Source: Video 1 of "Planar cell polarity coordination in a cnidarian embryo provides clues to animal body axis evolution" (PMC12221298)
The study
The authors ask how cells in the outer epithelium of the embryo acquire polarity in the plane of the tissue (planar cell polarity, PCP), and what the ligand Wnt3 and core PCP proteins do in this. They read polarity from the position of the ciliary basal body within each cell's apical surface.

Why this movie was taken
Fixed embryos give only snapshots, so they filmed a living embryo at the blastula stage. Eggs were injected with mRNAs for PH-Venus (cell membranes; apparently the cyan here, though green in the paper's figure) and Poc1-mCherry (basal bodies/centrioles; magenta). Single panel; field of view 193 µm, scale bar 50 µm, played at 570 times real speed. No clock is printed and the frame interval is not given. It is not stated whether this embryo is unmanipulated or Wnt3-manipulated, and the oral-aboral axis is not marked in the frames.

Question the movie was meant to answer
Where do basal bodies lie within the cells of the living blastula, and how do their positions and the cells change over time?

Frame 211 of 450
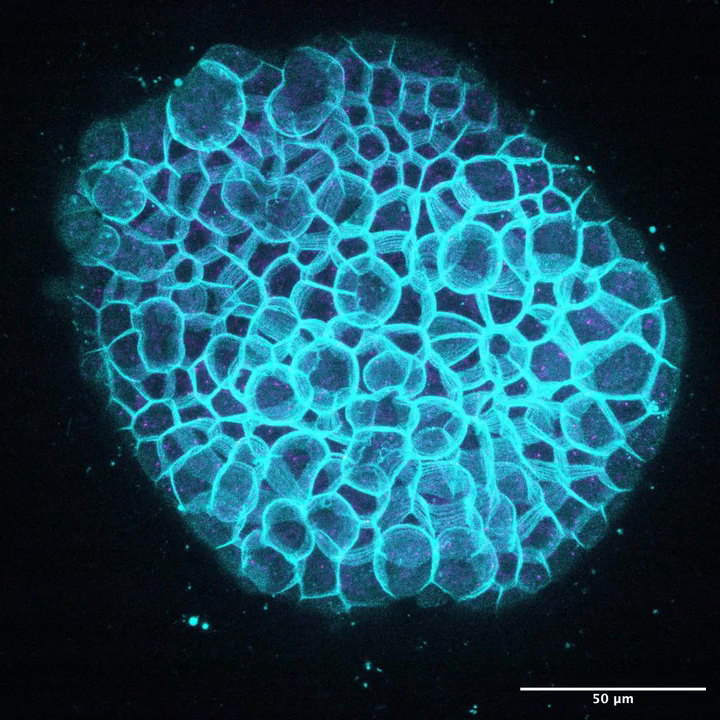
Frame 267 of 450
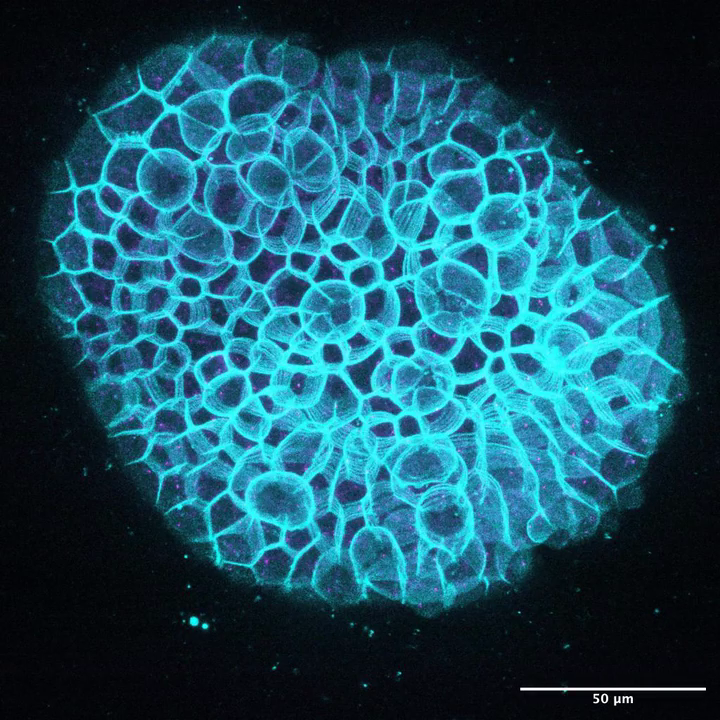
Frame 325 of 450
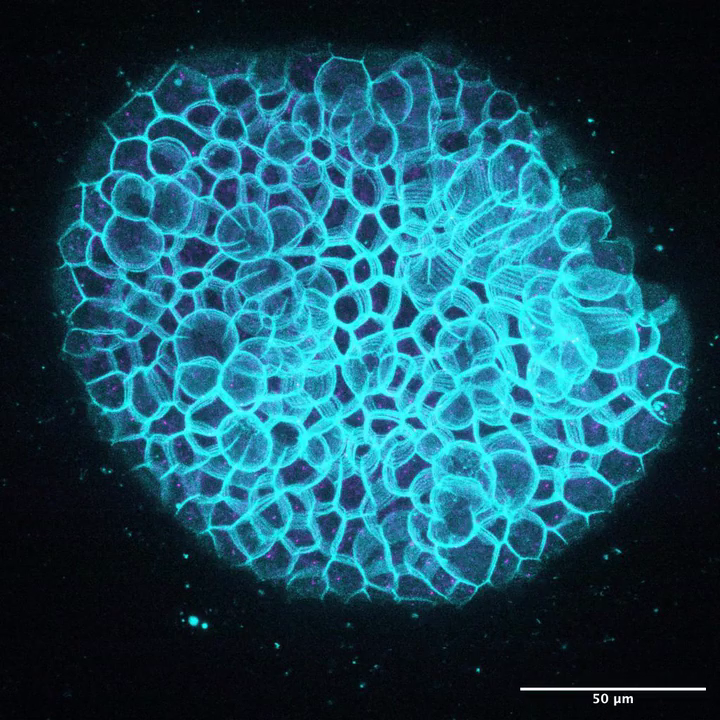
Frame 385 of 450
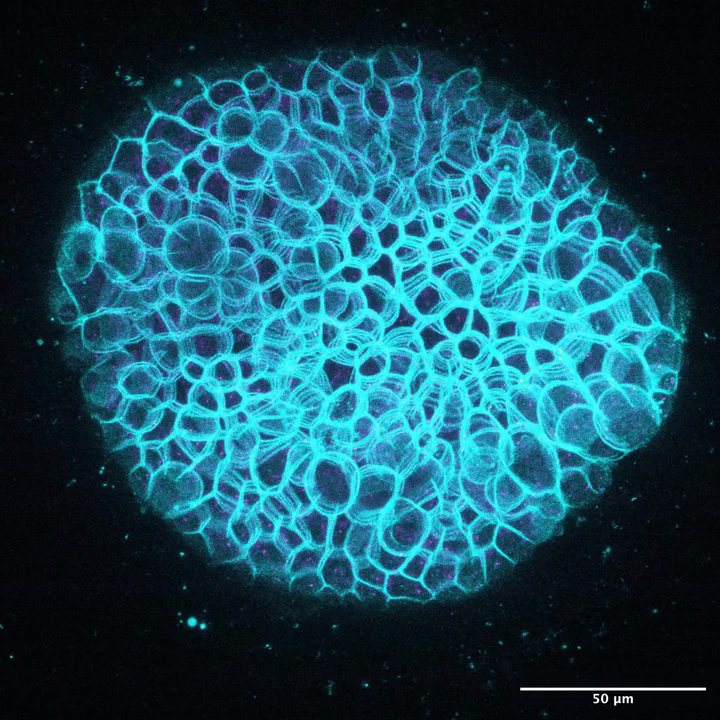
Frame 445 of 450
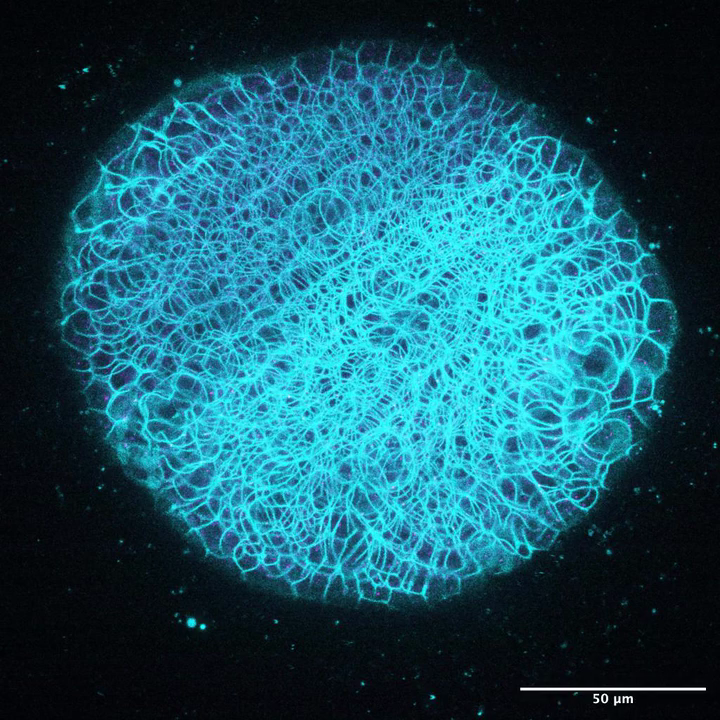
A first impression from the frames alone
Onset of embryo wobbling, recorded inside each stack as aligned rows of repeated membrane arcs. Seen: outlines are mostly single at 394-406, locally repeated by 419, widespread at 432, and dense across the sheet at 445, while the margin stays oval. Fixed specks stay put. Inference: the embryo moves while each stack is collected, probably because cilia have begun to beat. The spacing and direction of the arcs would then give speed and axis of motion, a functional readout of ciliary coordination that basal-body position does not provide here.

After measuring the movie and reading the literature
Jellyfish embryo starts turning during each scan
In the last scans of this one movie the embryo's surface shifts along one diagonal while its outline stays in place, which fits the known start of ciliary swimming at this stage, although cilia were not imaged.

Clytia embryos grow cilia and start to swim as late blastulae. The question is whether the end of Video 1 records that moment as rows of repeated cell outlines. The decisive tests of cause (cilia imaged, cilia blocked, raw slices, a second embryo) cannot be run here, so what follows is about motion in one embryo.

The first description mixed two things. Repeated arcs are there from frame 1: in a projection of separate slices, sloping walls and rounded cells appear as contour lines. They crowd together as cells get smaller, and outline density rises from 0.055 to 0.092 by frame 385. Arcs before about frame 415 are no evidence of motion.

Something else happens in the last five of 75 time points. Neighbouring time points stop matching: patch correlation, 0.70 or more until then, falls to 0.54, 0.41, 0.38 and 0.35, the last three at the level of unrelated time points. In 3 of the 5 images (433, 439, 445), four quadrants measured separately give the same direction, 12 of 12 between 27 and 51°; none of 47 earlier time points agrees as well. Contours of a still dome should instead point outward, differently in each quadrant. The outline overlaps itself by about 98%, and the bright outside speck stays single, equally wide and moves about 1 px or less per step. So the surface probably turns or rocks in place while each stack is collected.

Several results are less favourable. Frames 421 and 427 fail the quadrant test and frame 415 passes it, so onset is not sharply dated. On a directional-strength test only frame 439 exceeds the highest earlier value. Echo spacing differs between quadrants. Most small debris spots do not stay put, before or after onset, so 'fixed specks' is only partly right and passive rolling stays possible. Rolling and wobbling cannot be told apart.

Cilia as the motor is inferred from stage: the source paper places the start of swimming here, and an earlier Clytia paper says that agarose-held embryos from this stage still rotate by ciliary beating. The proposed readout is weak: an axis can be read, but not speed, as slice timing is not reported, and coordination was not measured. Basal-body directions were nearly random, and Fig 2E could not be matched to this movie.

The biology is known in this species; nothing new remains beyond the note that this movie records it. The practical point is a caution: cell positions in the last projections, clearly from frame 433, are unreliable.

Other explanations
1. Depth contours (z-step) alone, denser as cells become smaller. For: present from frame 1 and explain the slow rise; late directional strength at 433 and 445 is within the baseline range. Against: 12 of 12 quadrants share a direction at 433-445, and cells stop matching. As sole late cause 0.05; as cause of the arcs before about 415, very likely.
2. Stage drift or vibration. Against: bright speck single, width unchanged, about 1 px per step or less. The speck may lie at another depth than the moving slices, so brief vibration is not strictly excluded. 0.01.
3. Passive release or rolling in moving fluid, without ciliary drive. For: no cilia imaged; most detected debris spots lack a partner at the next time point. Against: stage agrees with known swimming onset. 0.08; may combine with ciliary drive.
4. Tissue flow or contraction. Against: shared direction over the sheet, stable outline. 0.02. Unequal quadrant spacing is a mild point for it, but is also expected for a curved turning surface.
5. File processing or frame blending. Against: each time point held unblended for six frames; speck single. Under 0.01.

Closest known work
Nearest: PMC2982836 (opened), Clytia Poc1. Same species and stage: from the onset of ciliogenesis at late blastula, agarose stops embryos swimming away 'but does not prevent them from rotating around their long axis'; Movie S2 legend says they rotate around the polarity axis by ciliary beating. Differs: bright-field, no in-stack echoes, axis stated to be the body axis. What is left as new: only that this movie's last scans record such motion; no new biology.
PMC12221298 (source, opened): swimming onset by stage; motion in Video 1 not mentioned.
PMC9521734 (opened), echinoderms: ciliary movement from blastula stages is the main obstacle to live imaging; mounting holds embryos only 'until they develop cilia'.
PMC5589754 (abstract only): calaxin knockdown in sea urchin gives uncoordinated cilia and defective directional movement, so a motion readout of ciliary coordination is already in use.

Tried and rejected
Speed from arc spacing (no slice timing; unequal spacing between quadrants; confounded by contours). Radial against tangential direction patch by patch (medians 33-55° at late points, not decisive). Net motion between late time points with 28 and 60 px searches (at chance). Oral-aboral axis from automatic basal-body positions (near random). Matching Fig 2E to Video 1 (no match). First speck tests (a check window off-centre, a check no value), replaced by a check. Dating onset by quadrant agreement (415 passes, 421 and 427 fail).

